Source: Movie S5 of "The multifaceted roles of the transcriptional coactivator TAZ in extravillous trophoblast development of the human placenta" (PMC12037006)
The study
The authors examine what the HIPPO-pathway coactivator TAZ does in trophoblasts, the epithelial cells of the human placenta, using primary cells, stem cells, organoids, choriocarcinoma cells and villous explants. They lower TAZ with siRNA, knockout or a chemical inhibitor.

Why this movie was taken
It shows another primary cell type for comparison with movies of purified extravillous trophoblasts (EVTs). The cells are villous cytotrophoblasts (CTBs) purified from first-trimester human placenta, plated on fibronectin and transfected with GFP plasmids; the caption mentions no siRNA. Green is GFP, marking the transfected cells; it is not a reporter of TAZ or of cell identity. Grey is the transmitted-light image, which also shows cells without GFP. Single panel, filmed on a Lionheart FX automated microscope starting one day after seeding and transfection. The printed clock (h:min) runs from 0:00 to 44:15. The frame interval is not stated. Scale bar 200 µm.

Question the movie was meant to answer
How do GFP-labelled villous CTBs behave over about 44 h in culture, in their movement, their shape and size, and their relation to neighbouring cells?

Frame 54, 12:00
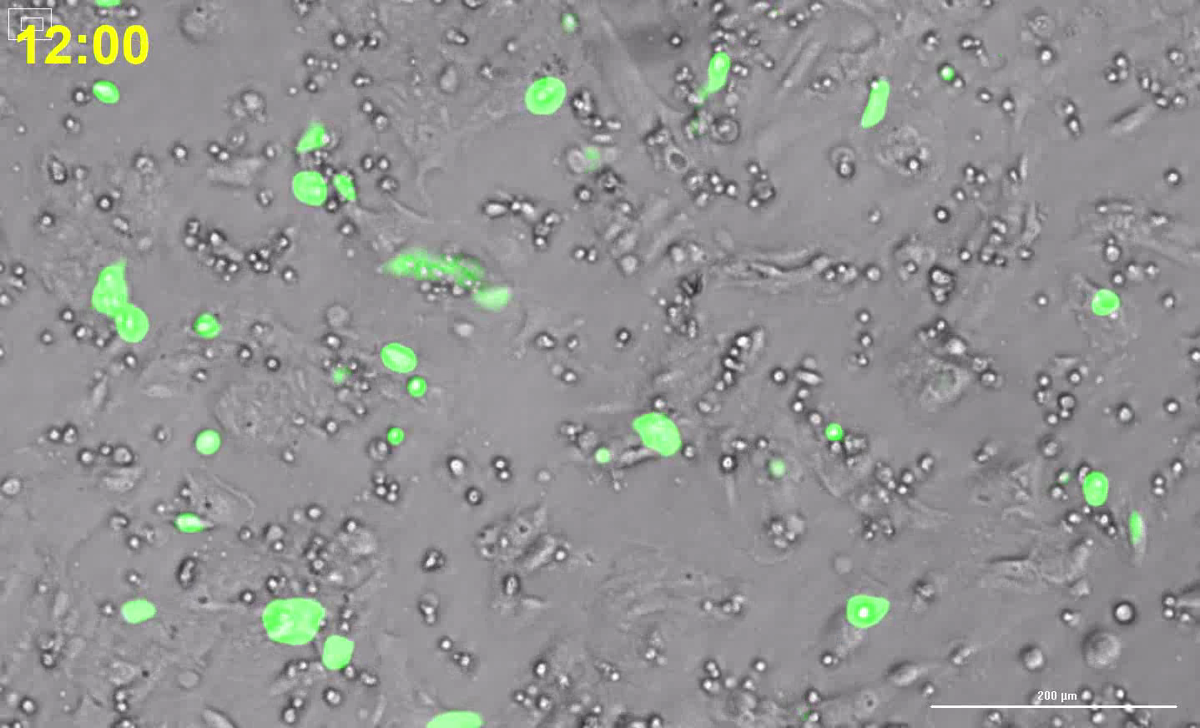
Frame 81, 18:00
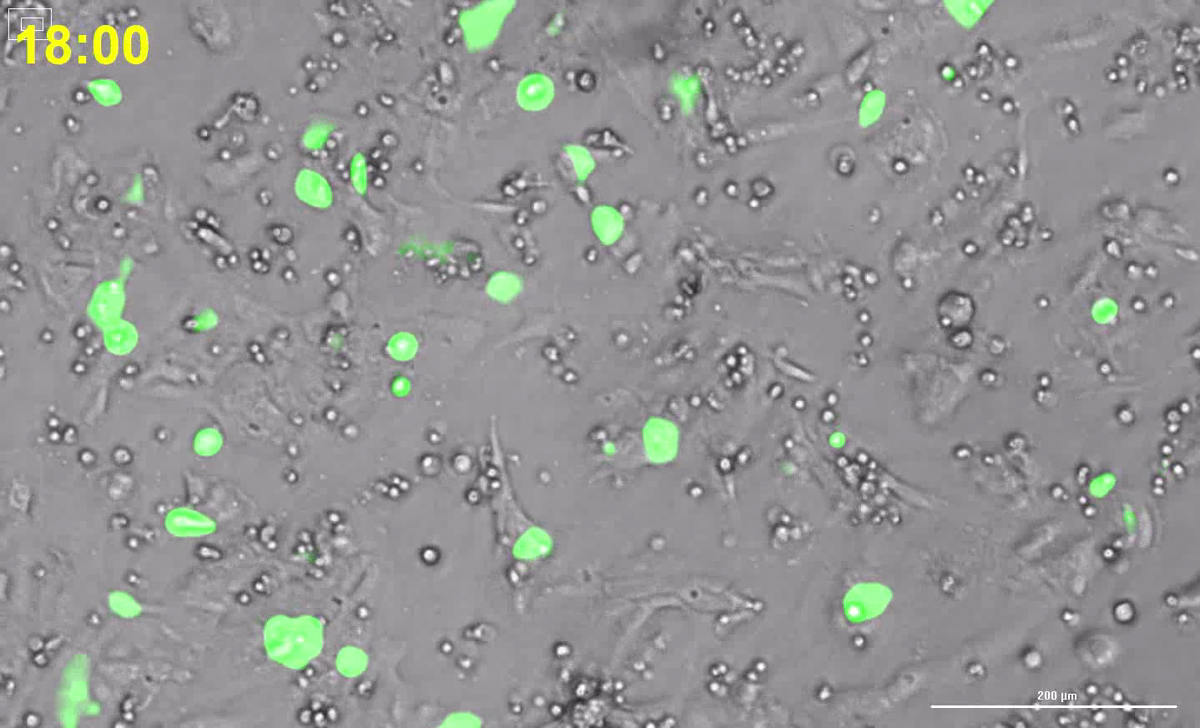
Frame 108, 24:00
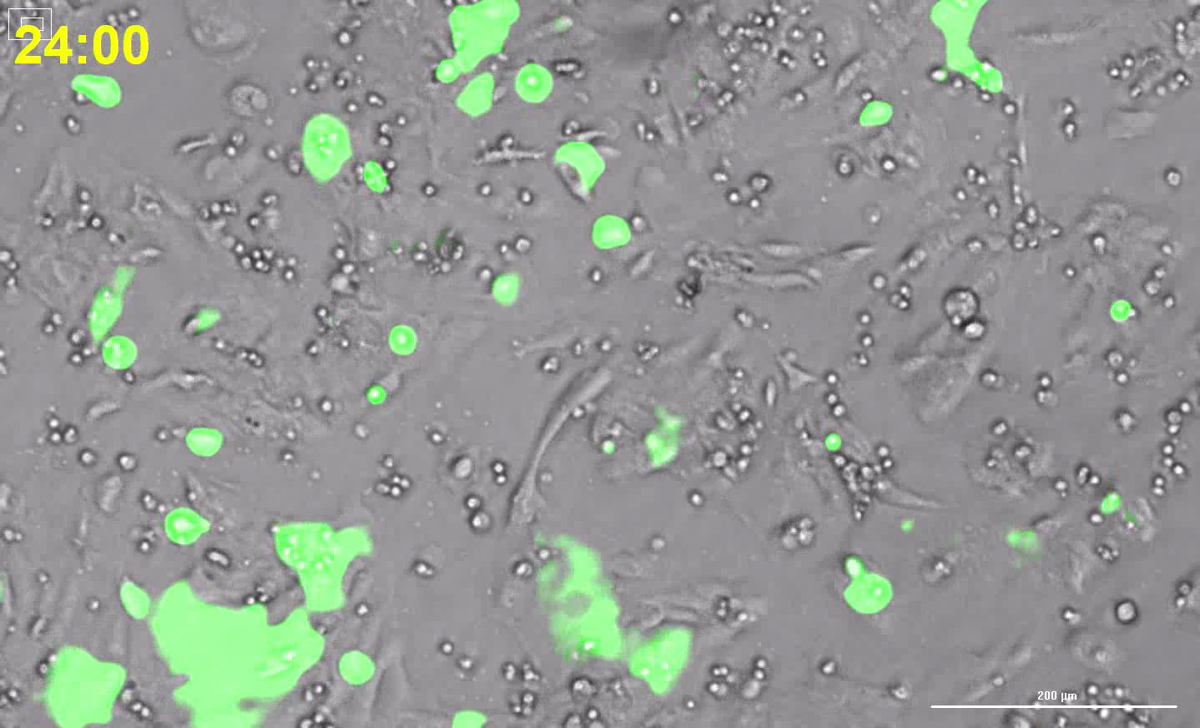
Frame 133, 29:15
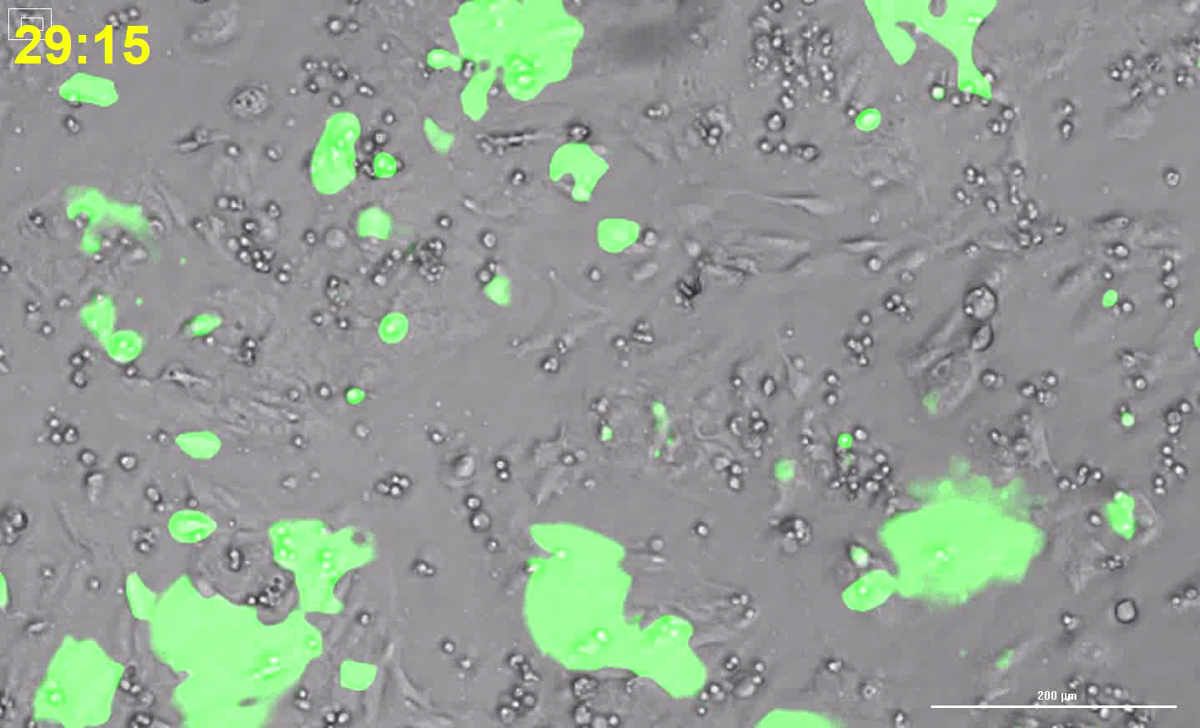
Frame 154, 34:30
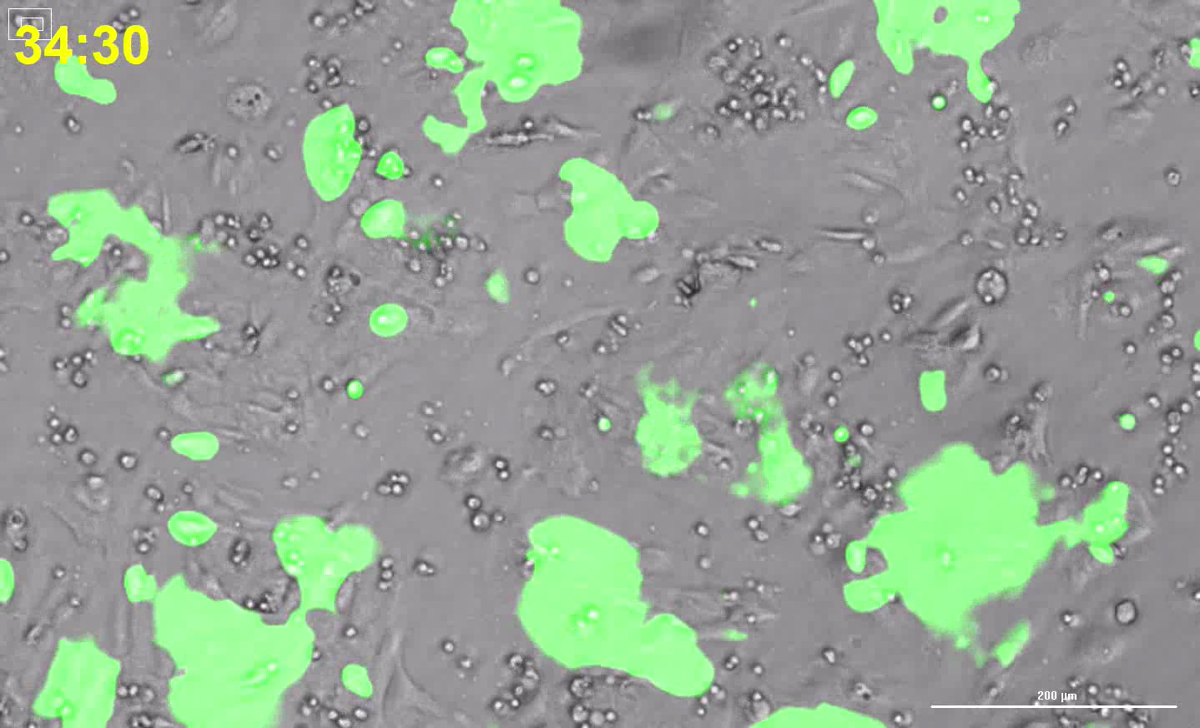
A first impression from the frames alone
Another compact cell vanishes just before a flat territory lights up beside it. The compact cell beside the spindle is bright at 18:00, still present at 18:45 and lost by about 19:30. Faint spots appear in a flat area close by at 20:15-21:00. By 22:30-24:00 the haze fills a territory whose upper lobe begins only a few tens of micrometres from where the cell was lost, and it is uniform by about 26:15. The notes treat the loss and the filling as separate events. Together they repeat the lower-right order (bright cell fades, haze appears, haze fills over hours). A looser case is the central angular cell, which fades over 21:00-26:15 before a flat patch emerges there around 30:00-33:45. The recurrence suggests a common event, in which a transfected CTB fuses into a large unlabelled syncytium, GFP drops below display threshold, and the donor nucleus then refills the shared cytoplasm. Death followed by unrelated late expression remains possible.

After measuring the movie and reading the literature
A cell's glow vanishes; nearby sheet lights up
A small green placental cell really does lose its glow 45 to 90 minutes before a flat patch beside it starts turning green, but only 2 of 12 such losses in this movie came before a new green patch, about what chance gives, so the pair does not show that the cell fused into the patch.

Villous cytotrophoblasts in culture fuse into flat multinucleate sheets. Did the bright cell that disappears at bottom centre turn the neighbouring sheet green? The decisive test, conserving total GFP across the loss, cannot be run on this clipped and compressed movie, and the test that can be run found no association. The cause is therefore open.

The sequence itself is real. The cell lights up at 14:15, is near saturation at 18:45, has lost 86% of its displayed green one image later, and is gone by 21:00. The field does not drift and neighbours stay bright. Green appears in the adjacent area from 20:15 and fills about 8,900 um2 by 25:30-26:15.

The link is weaker. The first spots are 114-118 um away, in the far lobe. At 21:00 faint haze reaches within 16 um of the lost cell at low thresholds but not at higher ones, so the direction of filling is uncertain. At 19:30 nothing is measurable in the sheet. The neighbouring spindle rounds up and leaves specks and a bead, which fits death or retraction as well as fusion.

The lower-right event looks more like transfer: the donor dims by about 62% in one interval, its remnant stays in the patch, and haze spans the patch one interval later. Even there a faint spot 86 um away precedes the dimming. At lower left, a dark sheet beside a green object turns green within 45 min. Fusion with label transfer is a reasonable inference for those sites, though no membrane or nuclear marker proves it.

Counts do not support a recurring rule. Of 12 compact-cell losses after 9 h, two had a nearby new territory, against 1.72 expected (p=0.55). The test needs about five to reach significance, so a minority mechanism would be missed. Only 4 of 17 territories had a detected nearby loss, and three of those share one lost cell. New green around lost cells is no greater than around retained ones (p=0.29). Seven early losses had no sequel. The central cell regrows on its own site.

S3 shows no comparable territory; the S4 scan cannot tell filling from spreading of green cells. Neither contains CTBs.

The paper already reports that GFP-transfected CTBs form large syncytial structures, and Fig. S5F prints stills from this movie. It does not describe donor loss or refill. GFP mixing during trophoblast fusion is established in BeWo cells. What remains is a hint in one or two events that needs raw data.

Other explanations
1. Donor fuses, is diluted below the display floor, then refills the sheet: about 0.35. For: timing, adjacency, faint haze 16 um from the donor at 21:00, one similar lower-right case. Against: far spots first, no statistical association, nothing at 19:30. Even spreading of the donor's clipped sum would add about 8 display units and none was seen; an unknown black cut-off may hide it (inference).

2. Donor death, lysis or retraction, with independent lighting of the territory: about 0.5. For: abrupt loss after about 4.5 h of glow from a granular clump; the spindle rounds up; specks and a bead remain; 13 of 17 territories light up with no detected nearby loss. Against: no clear corpse is resolved.

3. Donor fused with another dark cell, such as the spindle: about 0.1. For: residual green at its edge. Against: the spindle never becomes green.

4. Display or focus artefact, or movement away: about 0.05. Neighbours keep their brightness; no drift.

For the central cell, death to debris followed by regrowth fits equally well.

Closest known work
Nearest opened: PMC12037006 (source; passages, Figs 5 and S5): same movie, large GFP+ STBs already reported. Left as new: only the event-level order of one cell's loss and one sheet's filling, cause unproven.

PMC3261872 (passages read): GFP and dsRed BeWo lines fuse and mix label, scored by flow cytometry and fixed imaging. Same principle; differs in cell line, forskolin, and no tracking of a donor losing signal in the passages read.

PMC13385426 (passages read): trophoblast fusion scored by E-cadherin and multinucleation; EGFP for localisation only.

PMC5910494 (passages read): LC3B-GFP in BeWo; not content mixing.

PMC3827470 (opened, no matching passage).

PMC5297248, PMC2695462: search openings only, background.

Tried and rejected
- "Haze approaches the donor from the far end" as evidence against fusion: weakened. At 21:00 it depends on threshold, and lower right also has a far spot first, before its donor dims.
- Random-position refill test: 5 of 9 later losses refilled, 0.42 expected. Rejected, because green cells cluster and neighbours move in; with retained cells as control p=0.29.
- First loss-to-territory test: 1 of 11, null 0.63, p=0.51; its rule missed lower right, so it was loosened. The first time-matched null included the lost cells themselves; excluding them gives 1.72, p=0.55.
- Loss detection is a threshold rule and may miss gradual losses; "no preceding loss" means none detected.
- Intensity conservation: not testable. Rate argument: not discriminating.
- Drift or repeated frames: rejected.
- Some source-paper and literature reading ran in the same batches as later statistics.

